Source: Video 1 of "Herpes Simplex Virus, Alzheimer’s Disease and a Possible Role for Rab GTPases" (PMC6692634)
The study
A perspective on herpes simplex virus, membrane traffic and Alzheimer's disease, with new experiments. The authors purify membrane vesicles (endosomes) from PC12 cells, a rat neural-type line, on a sucrose gradient, inject them into the freshly dissected giant axon of the squid Loligo pealei, and film them to study their transport capabilities.

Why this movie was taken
It shows one injected axon, imaged on the retrograde side of the injection site (towards the cell bodies). Red: PC12 vesicles (fraction 2) labelled with DiI, a lipophilic membrane dye. Green: co-injected fluorescent beads, de-activated with glycine, as a comparison particle. The grey background is not explained. Single panel, scanning confocal, 40x water lens. The arrow labelled "Retro" points left, the retrograde direction. Scale bar 20 µm. Methods give 4 s between images, in sessions of 100 frames; no clock is printed, so timing in this file is not confirmed.

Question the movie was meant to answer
Do the red vesicles and the green beads move inside the axon, and if so, in which direction, how fast and in what manner?

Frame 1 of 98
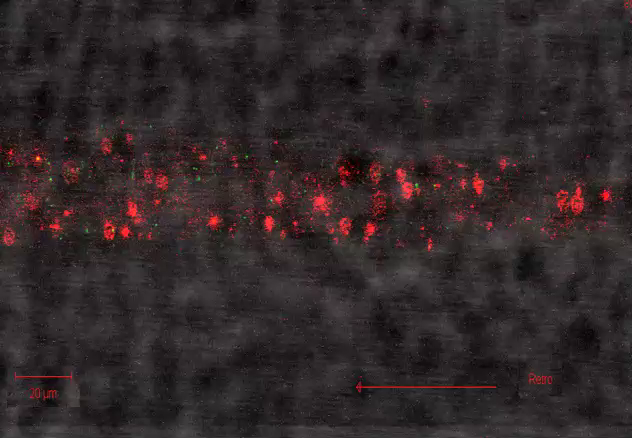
The squid giant axon is a single enormous process, and its axoplasm carries organelles along microtubules over long distances. In axons generally, microtubule plus ends point toward the terminal, so kinesins mostly haul cargo outward while dynein hauls it toward the cell bodies. A membrane cargo has to recruit these motors through surface proteins, Rab GTPases and adaptors among them. The experiment asks whether endosomes purified from a rat cell line still carry, or can acquire, what they need to engage squid motors. The glycine-deactivated beads, lacking a vesicle's membrane proteins, show what drift, diffusion or nonspecific binding alone would do.

At the start, the injected cargo already occupies a lengthwise band of axoplasm about 40 µm wide, probably the injected material confined within a much wider axon. DiI marks fine puncta and many bodies about 3–6 µm across, some with dimmer centres. These are large for single endosomes, so many are probably clusters or fused vesicles, though a few could be swollen compartments. The beads are smaller and sparser, commoner toward the cell-body side, and a few overlap or adjoin DiI-labelled membrane. That distribution could simply reflect the injection; a single frame cannot reveal transport, its direction or its speed.

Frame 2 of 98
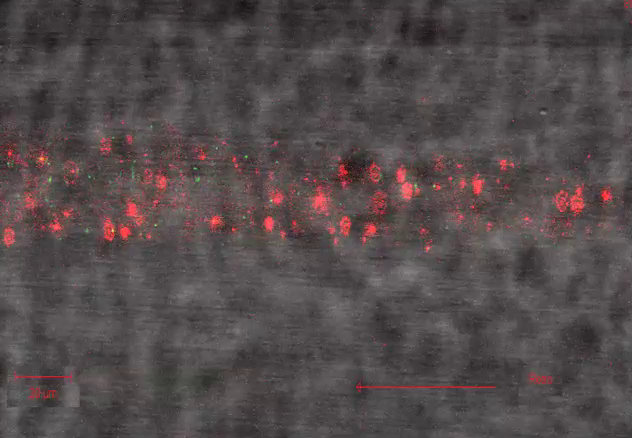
The larger DiI-labelled bodies are essentially parked over this interval: nearly all keep their positions relative to one another to within about 1 µm, and so do the beads that can be recognised in both frames. If the images are 4 s apart, fast transport at the 1–2 µm/s known from squid axoplasm would carry a cargo 4–8 µm, which would be obvious here, so these bodies are not making sustained fast runs in either direction. Bodies this large are probably held by the dense neurofilament and actin meshwork, or have not engaged enough motors to pull through it, though one interval cannot exclude slow or intermittent movement.

Their shared stillness also argues against appreciable bulk flow of the axoplasm, a useful baseline for judging later motion. The fine DiI puncta do change, but they are too faint and noisy to match individually, so motor-driven movement among them remains open. The brighter background affects the whole field and is probably not biological.

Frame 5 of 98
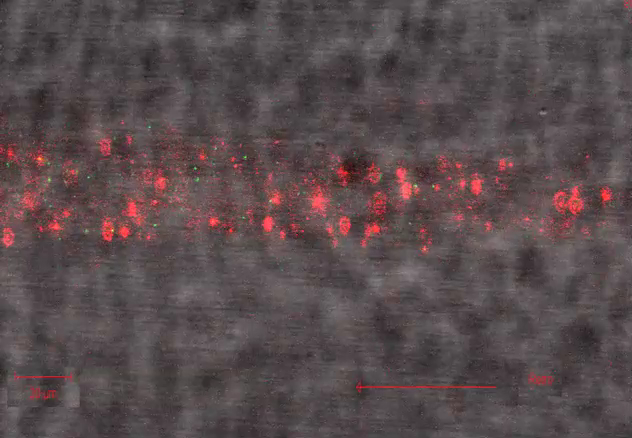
The large DiI-labelled bodies remain effectively stationary over three intervals, which makes slow starting or a single brief pause a weaker explanation. If the spacing is 4 s, uninterrupted fast transport would have carried them roughly 12–24 µm, yet most sit within about 0.5 µm of where they were, displaced if anything slightly toward the cell bodies. Recognisable beads do the same, so this is as likely to be slight settling of the axoplasm or sample as dynein pulling.

Smaller membrane already behaves differently. One faint, loose body gains about 4 µm anterograde on its parked neighbours, near 0.3 µm/s at 4 s per frame and against the shared drift. Kinesin would pull that way, though the motor is untested and three intervals are few. A small lobe on a larger body near the injection site creeps about 1.5 µm retrograde, and the bright part of a loose cluster shifts about 1 µm anterograde while its tail stays put; brief motor tugs or flexing of the cluster could do either. The beads show no such movement.

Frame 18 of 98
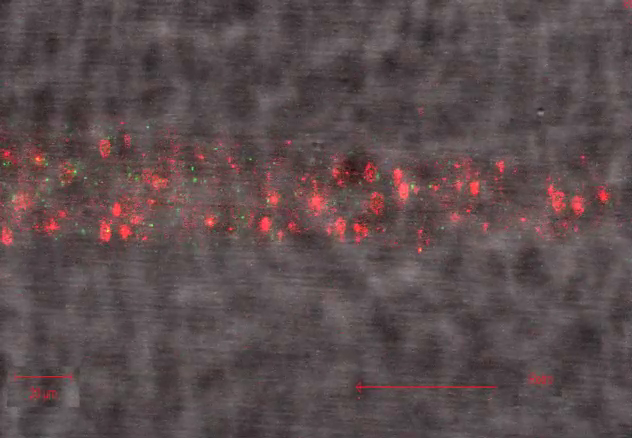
Small DiI-labelled bodies now travel in both directions while most large neighbours stay put. Two faint bodies advance anterograde, by about 12 and 15 µm, and a third small one by about 7 µm. The first two average 0.25–0.3 µm/s at 4 s per frame; one of them stalls when it reaches a parked body, which suggests obstruction or a tether.

Others go toward the cell bodies. A small lobe creeps about 7 µm, passing from one large body onto its neighbour. A body about 4 µm across moves some 5 µm, slowly at first and then faster, and a loose cluster goes about 4 µm, mostly early, then nearly stops.

Most other bodies, recognisable beads and a particle outside the band shift only 0.5–1 µm retrograde. Drift therefore cannot explain the retrograde moves, and the anterograde ones run against it. Kinesin and dynein each working on different cargo in the same axoplasm would fit, though neither motor is identified. The speeds are well below free organelle transport, as expected if drag or pauses limit bulky membrane.

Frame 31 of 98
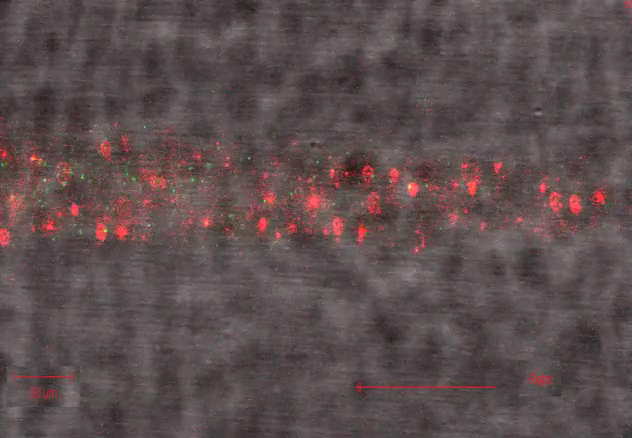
Transport is clearly bidirectional in this stretch. One DiI-labelled body, about 4 µm long, makes a sustained retrograde run of roughly 14 µm, sliding past a parked body beside it. If frames are 4 s apart it averages about 0.25 µm/s, with faster stretches near 0.4 µm/s and near-pauses. A faint body that had stalled against a parked one gets past it and runs about 19 µm anterograde at about 0.35 µm/s, and two other small bodies advance about 5 µm the same way. Most other bodies and recognisable beads shift only 1–1.5 µm retrograde, so neither drift nor bulk flow is the main cause. Such stop-and-go progress suggests motors, probably dynein on some cargo and kinesin on others, working against drag or obstacles, though the motors are untested here.

The larger body of a touching pair also appears to leave its partner abruptly, landing about 6.5 µm anterograde within a single interval, over a bead that had lain beside it, and staying there. At 4 s per frame that needs at least 1.6 µm/s. A fast kinesin pull, release from a strained tether or another body entering focus could each do this. The recognisable beads make no comparable run.

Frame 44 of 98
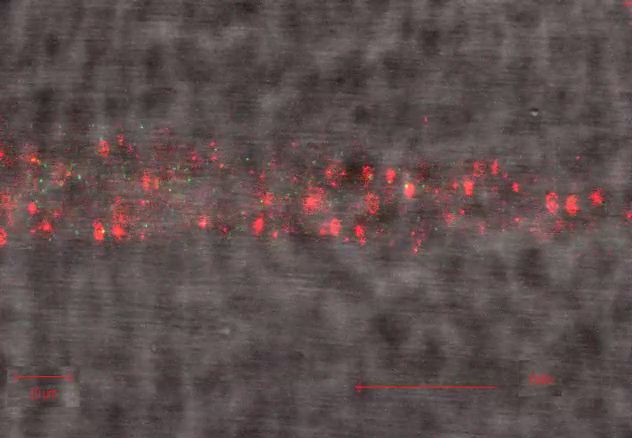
Retrograde transport continues and now involves several DiI-labelled bodies. The one about 4 µm long covers another 14 µm toward the cell bodies at about 0.25 µm/s, and the small lobe that had stalled on a parked body detaches and moves about 9 µm the same way, averaging 0.15 µm/s. A faint body waits a few frames, then runs about 13 µm, near 0.3 µm/s. Late in the interval a small particle at the edge of the band appears from the injection side and travels about 10 µm in three intervals, roughly 0.8 µm/s at 4 s per frame. That is the fastest sustained movement so far and the nearest to ordinary fast transport.

Anterograde traffic also goes on. At least three faint or small bodies advance about 5–8 µm, against a shared retrograde drift of about 1 µm. Parked, outward and inward cargo therefore share the same axoplasm, so motor engagement or local obstruction probably differs from body to body. Such persistence fits processive pulling, probably by dynein inward and kinesin outward. One bead overlying a parked body stays with it, and recognisable beads make no runs.

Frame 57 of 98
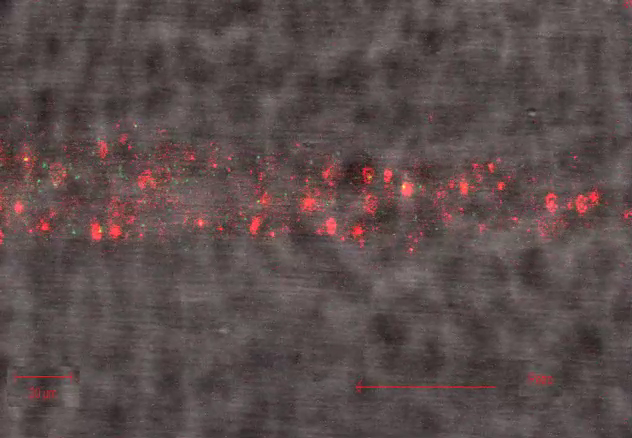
Fast retrograde transport is now plain in one small particle at the edge of the band, which covers about 27 µm toward the cell bodies, some 0.5 µm/s at 4 s per frame. Larger bodies are slower: the former 14 µm runner slows to about 4 µm, and the small body that left its parked neighbours adds about 6 µm. Most other bodies, recognisable beads and the particle outside the band drift only about 1 µm.

The body in the dark patch makes a round trip. It jumps about 3.5 µm retrograde in one interval, uncovering a bead that had overlain it, returns within two or three intervals, and overshoots about 3 µm anterograde before settling back over the bead. The bead never moves, so the axoplasm did not carry the body. Dynein and kinesin pulling in turn could do this, as could a stretched tether that recoils.

Anterograde movement includes one of two adjacent bodies, which separates from its partner by about 4 µm, mostly in one 20 s burst, and then stays beside the next body. Two fainter bodies advance about 5–7 µm. A bead on a parked body stays with it, and recognisable beads make no runs.

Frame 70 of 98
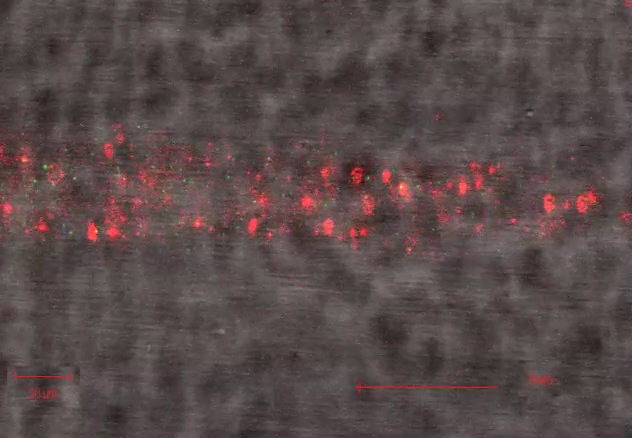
Retrograde transport continues at two tempos. The small particle at the band's edge covers about 24 µm more, near 0.45 µm/s at 4 s per frame. Larger DiI-labelled bodies move in shorter, stop-and-go steps: one leaves a parked cluster about a third of the way through and travels about 7 µm, a small one closes on a parked neighbour by about 6 µm, and the body in the dark patch and the one nearest the cell-body end gain about 2.5 µm. Most other bodies drift 1 µm or less. Independent starts fit dynein engaging intermittently on each cargo, or obstacles giving way.

The body in the dark patch first overlies a bead, then slides off it again, and the bead stays behind. That overlap was therefore probably not firm attachment, and the bead shows that the surrounding axoplasm did not carry both along.

One body shifts about 2 µm anterograde near the end, too briefly to identify kinesin. One cluster resolves into two lobes about 3 µm apart, through separation, fission or rotation. Recognisable beads make no runs.

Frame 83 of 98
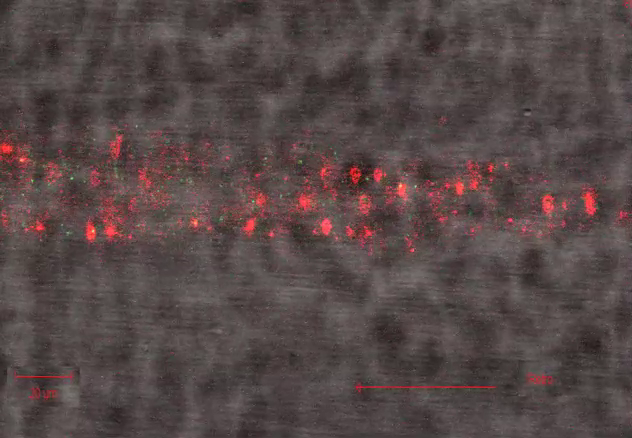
Retrograde transport continues in the faint DiI-labelled body that left its cluster: it creeps about 8 µm toward the cell bodies, past a string of beads, then halts for the last few frames. Those beads move only about 1 µm, as does the particle outside the band, so after subtracting drift it averages about 0.2 µm/s while moving (at 4 s per frame). A diffuse body nearer the injection site starts a similar slow run of about 8 µm, and the small particle at the band's edge covers about 22 µm, near 0.4 µm/s. Heavily loaded pulling of bulky cargo and freer movement of small cargo, probably by dynein, would fit. The long-distance retrograde runner passes out of view, and the second body by the dark patch starts late, gaining about 2 µm.

Two bodies shift about 2–3.5 µm anterograde and close up against adjoining membrane, one near the cell-body end and one nearer the injection site. The latter had looked two-lobed and becomes compact again, which could be contact, rotation or fusion.

A bright body also appears abruptly, cut by the cell-body edge, and comes more fully into view over a few frames, suggesting anterograde arrival, though rising into focus remains possible. Recognisable beads make no runs.

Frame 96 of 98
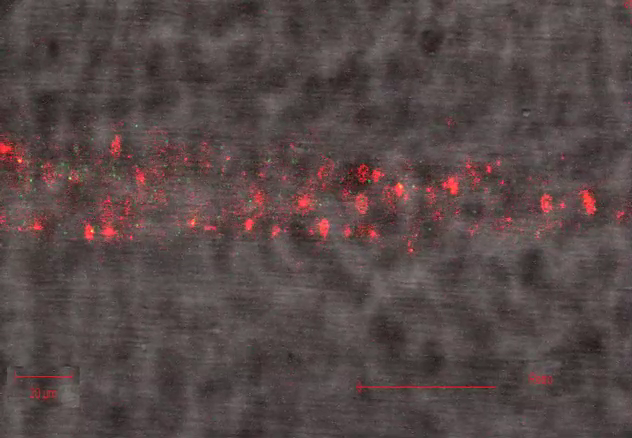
Transport again goes both ways, and one DiI-labelled body reverses. The body in the dark patch, which earlier crept toward the cell bodies and slid off a bead, jumps about 3 µm anterograde in one interval and stops close to its neighbour, back beside a bead that hardly moved. At 4 s per frame the jump is about 0.75 µm/s or faster. Reversal fits a switch to kinesin, but such a brief recovery of lost ground fits elastic recoil after dynein lets go equally well. Elsewhere a faint body advances about 5 µm anterograde.

Four bodies go retrograde. A small one leaves a large parked body and covers about 10 µm at roughly 0.5 µm/s, stopping near a small stationary one. The faint body that had halted resumes and gains about 6 µm, ending at a bead that stays put, and a diffuse body continues about 6 µm. Nearer the injection site, a smaller body travels about 6 µm and catches a larger one that advances about 2 µm; they become inseparable here, through contact, overlap or fusion. Parked bodies and the particle outside the band drift only 0.7 µm, and recognisable beads make no runs. That points to membrane-specific motor engagement, though bead size and surface also differ.

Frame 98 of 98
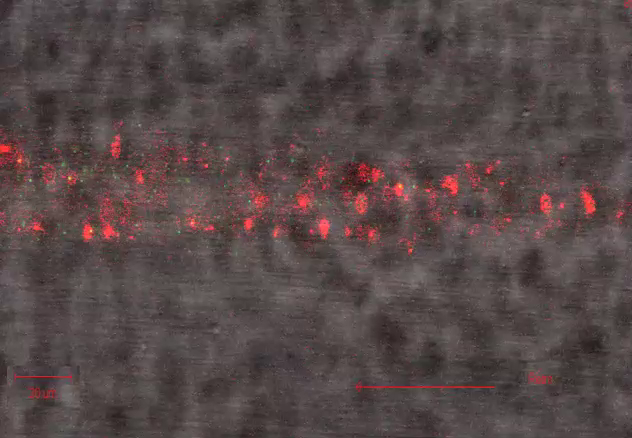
The axon's injected membrane bodies are nearly all pausing in these last two intervals, with no clear run in either direction. Most DiI-labelled bodies and recognisable beads hold position to within about 0.5 µm; the faint body at the bead gains perhaps 1 µm more, and the small fast one has come to rest beside its neighbour. At 4 s per frame this covers only 8 s, in which a run at the earlier 0.25 µm/s would gain about 2 µm, so the stillness fits stop-and-go transport and does not show that motors have failed.

The body in the dark patch stays beside its neighbour after its anterograde jump. It neither continues outward nor resumes its retrograde creep, so the jump looks like a brief event, still explicable by kinesin or elastic recoil. Its dynein may be disengaged or stalled, but that is a guess.

The movie therefore ends with most cargo parked, probably held by the cytoskeletal meshwork or without effective motor engagement. Only the larger or isolated bodies can be followed individually; the finest DiI puncta cannot, so transport of single small vesicles remains largely untested here.

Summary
In axons, dynein generally carries membrane cargo toward the cell body and kinesins carry it outward. Here, squid axoplasm held injected PC12 membranes as DiI-labelled bodies 3–6 µm across, probably clusters or fused vesicles, beside scattered beads. Times assume an unconfirmed 4 s per frame. Most large bodies stayed parked throughout, but a minority moved in both directions. One ran retrograde from about 50 to 290 s, covering roughly 40 µm in all, fastest at 0.25 µm/s; another small one crept a similar distance over the whole movie. From about 160 s a small particle ran retrograde along the band's edge for at least 80 µm at about 0.5 µm/s, and a further body left its cluster near 245 s and travelled about 24 µm. Two faint bodies meanwhile ran 30–40 µm anterograde in the first 180 s, and others made shorter outward moves. Several bodies jumped 3–7 µm in one interval, and one made a round trip. The last 8 s showed almost only pausing. Parked bodies, beads and a particle outside the band shared a slow retrograde drift of roughly 0.02 µm/s. Intermittent pulling by dynein and kinesin against drag and tethers would explain the runs, but the motors were not tested.

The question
The movie largely answers it. A minority of DiI-labelled bodies move. The brightest long runs are retrograde (frames 18–44 show two, frames 62–96 another), but faint bodies also make sustained anterograde runs (frames 2–46), so the traffic is bidirectional. Movement is stop-and-go at roughly 0.1–0.5 µm/s, with jumps above 0.75 µm/s. The movie's legend gives about 2 µm/s instantaneous velocity for two retrograde endosomes; the clearest runner's largest steps are about 2 µm per frame, so that would need frames about 1 s apart. Recognisable beads make no independent runs; they drift with parked bodies, and moving bodies slide past or off them. This supports membrane-specific transport, but bead size and surface also differ, beads are few and faint, and most labelled bodies are parked too. The finest puncta could not be tracked.

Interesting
First, the body in the dark patch twice moved retrograde and came back: a jump of about 3.5 µm with return and overshoot (frames 44–49), then a creep followed by a 3 µm jump outward (frames 63–88). This could be elastic recoil after dynein releases, or a switch to kinesin. I am confident of the reversals, not their cause. Faster imaging with dynein or kinesin inhibitors could separate these, since recoil should decelerate smoothly.

Second, direction differs between bodies from one preparation. Perhaps their surface proteins differ: in the same axon, virus particles associated with APP go anterograde whereas stripped capsid-tegument complexes go only retrograde (PMC3069030). Confidence is low. Labelling Rab or APP on moving and parked bodies would test it.

Third, some bodies meet and become inseparable (frame 96), and many are too large to be single endosomes. Injected membranes might cluster or fuse inside the axon, and size might limit transport, since the fastest sustained runner was small. Confidence is low, because overlap looks the same. Two-dye vesicle mixing, electron microscopy and size-sorted tracking would test it.

Fourth, the shared retrograde drift occurs while the background texture seems nearly fixed. Axoplasm might be sliding or settling after injection, but the texture could be optical and the drift mechanical. Labelling the axonal sheath and neurofilaments, and filming both sides of the injection, would decide.

